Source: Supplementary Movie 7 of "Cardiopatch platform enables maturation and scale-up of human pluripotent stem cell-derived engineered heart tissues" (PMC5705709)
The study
The authors grow heart muscle cells from human induced pluripotent stem cells (line DU11) in a fibrin-based hydrogel held by a frame, making thin sheets called cardiopatches, and test their structure, contraction and electrical activity in culture and after implantation.

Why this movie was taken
It compares optical mapping of 3-week-old patches of three sizes: Ctrl (7 × 7 mm), Mega (15 × 15 mm) and Giga (36 × 36 mm). Patches carry the voltage-sensitive dye di-4-ANEPPS, and blebbistatin stops contraction. A point electrode stimulates one corner. Colour reports membrane voltage, probably blue for rest to red for peak (this scale is stated only for another movie). Ctrl and Mega were recorded with a 504-channel photodiode array (1.2 kHz), Giga with an EMCCD camera (125 Hz). The sizes appear to be shown one after another, labelled in the frame. The trace below is probably a signal from one recording site, with a red line marking the current time. A clock in seconds is printed; it may restart for each patch. Scale bar 1 cm.

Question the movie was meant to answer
How does electrical activity behave across patches of different size after stimulation at a corner?

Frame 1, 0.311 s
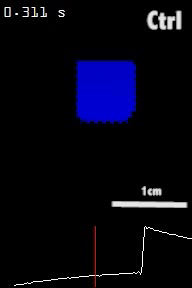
The control cardiopatch is electrically at rest across its whole 7 × 7 mm sheet, waiting for a stimulus. It is built from human iPSC-derived cardiomyocytes in a fibrin-based gel. In heart muscle generally, a depolarised cell opens its sodium channels and fires. Current then passes through gap junctions to bring its neighbours to threshold, while calcium current sustains the plateau and potassium currents later restore rest. Blebbistatin blocks myosin, so the patch can fire without contracting and distorting the di-4-ANEPPS voltage signal.

Pacing one corner asks whether the cells are coupled well enough to carry a single continuous wave to the far side, and whether that still holds in much larger patches, where a poorly coupled region could delay, block or break up the wave.

At 0.311 s the dye reports uniformly low voltage, with no corner activated and no spontaneous focus visible. The time marker sits on the trace's shallow rise, well before a steep upstroke. That rise could be slow diastolic depolarisation, common in immature iPSC-derived cardiomyocytes, but its flattening course fits recovery from an earlier beat less clearly than baseline drift, and one trace cannot decide. The uniform rest suggests the sheet is ready to be excited, though conduction is still untested here.

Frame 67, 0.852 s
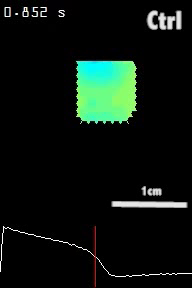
The control patch has fired one action potential as a single coupled sheet and is now repolarising. Excitation began at the lower right corner, presumably the paced one, at 0.483 s. It crossed as a smooth, curved front and had depolarised every cell by 0.508 s, with no block or break-up. About 1 cm in 20-25 ms is roughly 40 cm/s, though only three frames catch the front. Sodium current and gap junctions probably carried it without a major gap.

The cells then held a slowly falling plateau, probably as calcium entry offset growing potassium efflux. At 0.852 s, about 0.36 s after the traced site's upstroke, the dye reports intermediate voltage throughout. Recovery does not retrace activation: cells along the upper left edge fired last yet are furthest repolarised, so their action potentials must be shorter. Electrotonic current can produce such an inverse relation in ventricle, strongly in rat and weakly in pig (PMC3792354); local channel differences could too. The small spread suggests coupling evens out recovery, which generally disfavours re-entry.

The trace climbs after this beat far less than at the start of the record, so most of that first rise was probably baseline drift.

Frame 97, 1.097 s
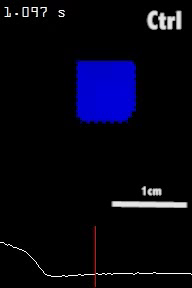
The control patch has finished its action potential and returned to electrical rest as one unit. After the slow plateau, the cells repolarised steeply: dye signal was near rest everywhere by 0.893 s, and the traced site reached its lowest point at about 0.91 s, some 0.4 s after its upstroke. Cells along the upper edge still led slightly, then the gradient faded. Calcium channels were probably closing while rapid delayed-rectifier potassium current (hERG), then inward rectifier, pulled voltage down. Coupling current would help hold neighbours together. No region stayed depolarised or fired again, so there is no sign of re-entry or an early afterdepolarisation.

Voltage signal then crept up very slightly across the sheet by 1.097 s, without a focus. Potassium conductance decaying after a small undershoot could explain this and its flattening, which fits less well with pacemaker depolarisation building toward threshold; recording drift or filtering remains possible. Sodium channels are probably recovering, but excitability is untested until another beat.

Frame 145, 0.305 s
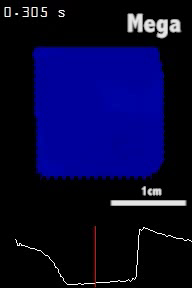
The control patch stayed electrically quiet for about half a second, then began a second beat just as its record ended. No spontaneous focus formed, and the trace was flat from about 1.1 to 1.4 s. In the last frame, at 1.482 s, cells at the lower right corner depolarised abruptly while the rest of the sheet stayed at rest. That is the same corner as before and 1.00 s after its first activation, so 1 Hz pacing is far likelier than pacemaker depolarisation reaching threshold. The record stops before this wave spreads.

The movie then switches to a different tissue, the 15 × 15 mm Mega patch, which is resting between beats. Its trace opens on an earlier plateau and reaches its trough near 0.2 s, so the site probably recovered only about 0.1 s ago. Inward rectifier current probably holds the sheet near rest while sodium channels recover. At 0.305 s no region remains depolarised. The traced site fires about 0.15 s later, showing it regained excitability, but propagation across the larger sheet is untested. A gentle post-beat climb recurs here, favouring a beat-linked origin or filtering over random drift.

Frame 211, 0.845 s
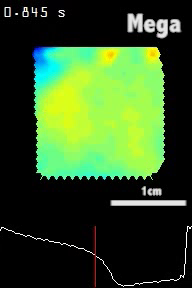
The Mega patch has carried one continuous action potential across its larger sheet and is now repolarising. Cells at the upper left corner, presumably the paced one, fired between 0.436 and 0.444 s. A smooth, arched front then reached the opposite corner at about 0.493 s, and all cells were depolarised by 0.501 s. Its speed was steady, about 40 cm/s by the scale bar and nearer 35 cm/s if the sheet is really 15 mm wide. Gap-junction current therefore probably kept bringing resting cells to sodium-channel threshold with no visible block.

After a declining plateau, the traced site is entering its steep fall, about 0.38 s after its upstroke. Unlike the control patch, this sheet shows its earliest-firing corner furthest recovered. The last-firing corner is not the most depolarised, so local action potential duration also matters. Small areas along the upper edge reached full signal with the wave, sagged during the plateau and now lag in recovery. Residual motion could cause this late distortion, as could local channel differences or scaling.

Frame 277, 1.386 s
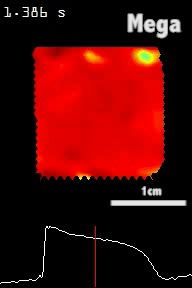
The Mega patch has completed its beat and fired a second, near-identical one, now holding its plateau. Its cells repolarised together, reaching rest across the whole sheet by 0.935 s with no late region left to re-excite its neighbours. They then rested for about 0.24 s at the traced site, long enough for sodium channels to recover. Voltage signal crept up slightly but formed no focus, and the upstroke was abrupt, which fits a paced beat better than pacemaker depolarisation reaching threshold.

The upper left corner fired again at 1.165 s, 0.72 s after its first activation. The same smooth front crossed at the same speed and had filled the sheet by 1.222 s, which suggests gap-junction coupling supports reliable conduction from beat to beat. The plateau has since declined slowly, probably through balanced calcium and potassium currents.

The low-signal areas along the upper edge again start at full signal, drift along the edge and deepen over the first 0.15 s of the plateau. A repeatable sag that builds after the upstroke fits residual contraction despite blebbistatin better than the local channel differences I proposed.

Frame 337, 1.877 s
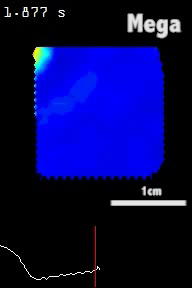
The Mega patch has recovered from its second beat, and a third is just starting at the same upper left corner. Repolarisation again began there: by 1.550 s the first-fired corner and parts of the upper edge led, while cells nearer the middle left lagged. All were near rest by 1.631 s, so the gradient lasted less than about 0.1 s. Potassium current probably overtook fading calcium current, with gap junctions limiting differences between neighbours.

After roughly 0.24 s of rest, enough sodium channels have evidently recovered for the corner to fire. It fires 0.71 s after its previous activation, matching the earlier 0.72 s interval, and the small deflection at the trace's end resembles one just before the previous upstroke, probably a stimulus artefact, so pacing is likelier than a spontaneous focus. The slow diastolic climb alone produced no beat elsewhere. A faint band ahead is separated from the active corner by resting cells, so it is probably filtering rather than spreading current. The trace ends too soon to show this wave crossing.

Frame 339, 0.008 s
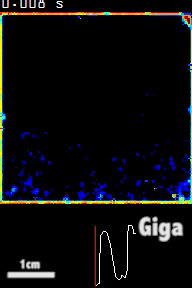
The movie now switches to a third tissue, the 36 × 36 mm Giga patch, whose cells appear mostly at rest before a beat. Over the first 8 ms the sheet barely changes, and the traced site sits at its lowest level with a steep upstroke just ahead. Scattered weak signal in the lower part could be cells still slightly depolarised from an earlier beat, but its speckled form fits camera noise or uneven dye better than tissue joined by gap junctions, which would smooth such differences. The strong signal along the border and in the upper right corner is equally static, so it is probably an edge effect; that corner may be the paced site, but no wave is yet leaving it.

The trace shows two action potentials to come, with a small bump before the second, perhaps another stimulus artefact. Excitation must now cross a diagonal of about 5 cm, giving any coupling defect more room to slow or block it.

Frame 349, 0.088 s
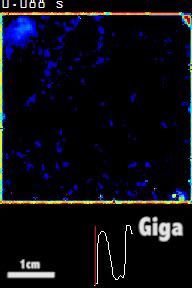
The Giga patch has begun to fire at its upper left corner, where a compact group of cells about 6-7 mm across depolarises between 0.072 and 0.088 s. The corner is probably being paced, with sodium current starting the upstroke and gap junctions pooling it among neighbours; its voltage is still low, and the traced site remains at rest just before its own upstroke. This corrects my suggestion that the upper right corner was paced: its strong signal never changes, so it is probably an edge artefact.

The scattered signal in the lower part faded steadily over the first 50 ms or so, so some of it was probably the tail of an earlier beat, with cells far from the origin recovering last, rather than noise alone. Meanwhile, isolated patches nearer the active corner appeared by about 0.05 s and strengthened in place. They precede the wave and do not advance, so slow diastolic drift or filtering is likelier than spreading excitation. Propagation across the sheet is still untested.

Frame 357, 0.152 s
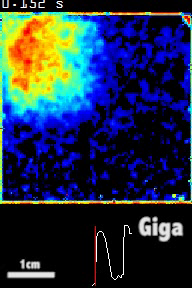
The Giga patch is now carrying a propagating action potential away from its upper left corner, and about a quarter of the sheet is depolarised. From 0.088 to 0.152 s the front stayed continuous and roughly rounded, advancing about 14-16 mm along and down the sheet. That is roughly 20-25 cm/s, below the 40 cm/s or so measured in Mega, though detectors and sampling differ. Gap junctions probably still deliver enough current to fire each next group of cells. No block is visible so far, but more than half the path remains.

Cells near the origin took about 40 ms to approach peak, leaving a transition zone about 1 cm wide. Immature cells with limited sodium current could rise slowly, though camera averaging and smoothing would also broaden the upstroke.

The traced site is just starting its upstroke. Faint signal also rises far ahead of the front, beyond the few millimetres local current normally reaches, strengthening the case for drift or filtering.

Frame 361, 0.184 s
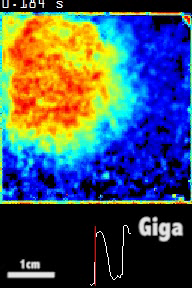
The Giga patch is still carrying one continuous action potential, and roughly half its cells are now depolarised. Over 32 ms the front advanced about 7 mm along the sheet and 9-10 mm down it, roughly 23-30 cm/s. Conduction has therefore not slowed visibly with distance, probably because each newly fired group supplies enough gap-junction current to recruit the next. Small irregularities appear at the front, including a lagging pocket about 2 mm wide, but neither block nor break-up follows.

The front bulges through the interior and trails slightly along the upper and left margins, perhaps because marginal tissue conducts less well or gives weaker signal. The first-fired cells stay near peak, probably as calcium current takes over from sodium current, and the traced site is about midway up its upstroke.

Faint signal ahead now rises broadly, mostly sooner in cells nearer the front. That ordering favours filtering that smears the upstroke backward in time over the diastolic drift I also proposed.

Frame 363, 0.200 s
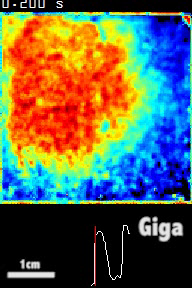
The Giga patch is still conducting one action potential, and around two-thirds of its cells are now at least partly depolarised. Over 16 ms the front advanced about 5-6 mm along and down the sheet, roughly 30-38 cm/s. Front speed has risen with distance, from about 25 cm/s over the first 1.4 cm to about 31 cm/s over the next. Strongly convex fronts conduct more slowly because their current feeds more resting tissue ahead (PMC3817246), so the flattening front may explain part of this; Mega's front showed no such change, and the blurred edge also contributes. There is no slowing with distance.

The lagging pocket is now surrounded by more depolarised cells and is rising only slowly. A narrow strip near the upper edge also lags, although cells beyond it are depolarising. Excitation probably went around both through neighbouring gap junctions without the wave breaking. Sparse or poorly coupled cardiomyocytes could explain them, as could weak dye signal.

The traced site is nearing the top of its upstroke. The far lower right corner remains mostly unexcited.

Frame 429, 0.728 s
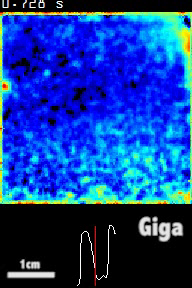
The Giga patch has carried its action potential to the far side and is now completing repolarisation. By 0.288 s nearly all cells were depolarised, including the lower right corner, so the local delays blocked nothing. The lagging pocket climbed gradually and matched its neighbours only by about 0.33 s, while a second low spot deepened about 1.4 mm away from roughly 0.30 s. So slow a rise, with a neighbour fading after it had fired, fits residual motion better than weak dye or a late upstroke.

Recovery began along the upper side and was deepest near the paced corner by 0.640 s, with lower right cells mostly last, as potassium current probably overtook fading calcium current. This broadly follows activation and supports reading the initial lower signal partly as an earlier beat's tail. The traced site is about three-quarters recovered 0.54 s after its upstroke, slower than in the smaller patches; channel differences or camera filtering could contribute.

A sharply bounded triangle at the left edge brightened while neighbours recovered, then shrank to a spot. It excited no adjacent cells, so residual motion or an edge artefact is likelier than an afterdepolarisation. The weak upper right region also lags, but no re-entry appears.

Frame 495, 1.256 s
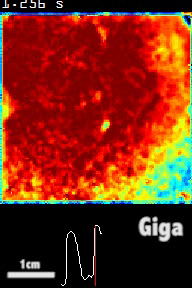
The Giga patch has returned to rest and launched a second action potential, which is now crossing the sheet along the same route. Its late-recovering lower right cells were near rest by 0.816 s, leaving no visibly depolarised pool to drive re-entry. After about 0.4 s near rest at the origin, sodium channels had evidently recovered enough to fire.

The upper left corner activated again between 1.112 and 1.128 s, about 1.02 s after its first beat, which fits pacing near 1 Hz. The smooth front has since crossed at about 30 cm/s on average, again faster far from the origin, and only the lower right corner remains largely unexcited. Coupling therefore probably supports repeatable long-distance conduction. The lagging pocket and the upper strip reappear in the same places, so they mark fixed local features rather than random noise.

The traced bump at roughly 1.0-1.1 s matches faint brightening that began near 0.9 s across the whole sheet, strongest at its margins. It lasted 0.1 s or more and formed no wave, so slow diastolic depolarisation, drift or filtering is likelier than the stimulus artefact I suggested.

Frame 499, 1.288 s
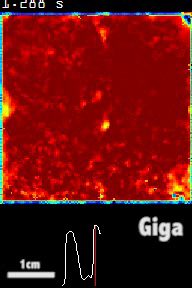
The Giga patch has nearly completed its second sheet-wide activation: over 32 ms the wave swept up the remaining cells along the right side and drove most of the lower right corner into the action potential. Cells at the upper right, at intermediate voltage at 1.256 s, joined the peak by about 1.280 s, so that region was late but not blocked. The far corner rose most during the first 16 ms, then more slowly, leaving a small group of cells below peak. They may still be finishing their upstroke, or have sparse cells, weak dye or edge effects.

Gap junctions have therefore probably carried a second beat across nearly the full 5 cm diagonal without visible break-up. Earlier-fired cells stay close to peak, probably held by calcium current, and the traced site has just reached its peak; the signal is clipped at the top of its scale, hiding small differences. The lagging pocket again climbs gradually while surrounded by fully depolarised tissue, the same slow ramp as in the first beat, which fits residual motion better than a delayed upstroke. The left-edge triangle, previously high during recovery, is now low, which further supports an artefact there.

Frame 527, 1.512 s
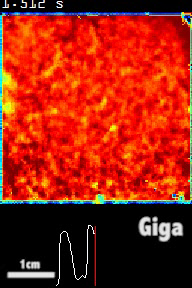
The Giga patch has completed its second activation and now holds its plateau. The last cells in the lower right corner reached peak by 1.328 s, so they were still finishing their upstroke, and the wave has crossed the whole sheet unbroken. Voltage then falls slowly almost everywhere at once, probably as potassium efflux begins to outweigh calcium entry. By 1.512 s cells near the paced corner have declined slightly more, while the upper right corner and parts of the lower left stay nearest peak, a hint that recovery will again start near the origin.

The small pocket has filled in gradually, reaching peak by about 1.36 s, and from about 1.33 s a second low spot has deepened about 1.4 mm away. Both the sites and the order match the first beat, so neither weak dye nor delayed conduction alone explains them; residual contraction shifting a fixed structure is likelier. The fine mottling probably includes noise, since coupling should smooth such differences.

The trace ends about 16% below peak, so this beat's recovery is unseen. Within these records, all three sizes conducted corner-initiated waves without visible re-entry.

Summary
Each cardiopatch acted as one electrically coupled sheet. In heart muscle generally, sodium current fires each cell, gap junctions pass current to its neighbours, calcium current holds the plateau, and potassium current later restores rest; the movie shows voltage only, so these currents are inferred.

The control patch was at rest at 0.311 s, fired from its lower right corner at 0.483 s, was fully depolarised by 0.508 s and near rest by 0.893 s. The same corner fired again at 1.482 s, as its record ended. The Mega patch fired from its upper left corner at 0.444 s, was fully depolarised by 0.501 s and at rest by 0.935 s. A second, near-identical wave crossed from 1.165 to 1.222 s, and a third began around 1.877 s.

The Giga patch activated at its upper left corner by 0.088 s, was about two-thirds depolarised at 0.200 s, and almost fully by 0.288 s. It was near rest by 0.816 s. A second wave, started by 1.128 s, filled the sheet by 1.328 s and held its plateau at 1.512 s.

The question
After corner activation, a single continuous wave crossed all three patches, then the cells repolarised together, without visible block, break-up or re-entry. Mega and Giga repeated this. Larger sheets took longer to activate, about 25 ms (control), 50-60 ms (Mega) and 150-200 ms (Giga), but conducted as one, with no slowing with distance. By the printed clock and scale bar the front moved at about 45 cm/s (control), 40 (Mega) and 30-33 (Giga, rising from about 25 near the origin to over 40 far away). The movie's own legend gives 29.1, 28.8 and 30.1 cm/s.

The movie answers clearly that conduction stays continuous. My control and Mega speeds are probably too high: frames are 8 ms apart and the scale bar makes those sheets about 15% wider than nominal. The apparent fall with size is therefore not reliable evidence that size slows conduction. Stimuli are unmarked, but beats 1.0 s apart (control, Giga) and 0.7 s apart (Mega) from a fixed corner fit pacing at different rates, which also limits comparison of recovery. Detectors differ, Giga's second recovery is unseen, and each size is one patch.

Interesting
1. Recovery order does not simply follow activation. In the control patch, late-firing upper-left cells recovered first (0.852 s); in Mega, the first-fired corner led (0.845 s), but the last-fired was not most depolarised. Later-firing cells therefore tend to have shorter action potentials, as electrotonic current can cause in ventricle, strongly in rat but weakly in pig (PMC3792354). Moderately sure; map it over many beats while pacing from different corners at one rate, then compare cell density and channel expression.

2. The voltage signal climbs slowly between beats in all three patches, without forming a focus. Residual pacemaker activity or decaying potassium conductance could cause it, as could drift or filtering; the larger rise at the start of the control trace is probably drift. Low confidence; test with microelectrode recordings, and with ivabradine while monitoring for hERG block.

3. Small spots misbehave only after the wave has passed, the same way in both beats. A Giga pocket about 2 mm wide ramps up over about 0.13 s while a spot 1.4 mm away fades, and areas along Mega's upper edge start at full signal, then sag. Even minimal motion can distort optical plateau and recovery while hardly affecting upstroke timing (PMC10952556), so residual contraction is likelier than poor coupling. Moderately sure; track the raw images for motion, use ratiometric dye recording or more blebbistatin, and stain connexin-43 and cardiomyocytes there.

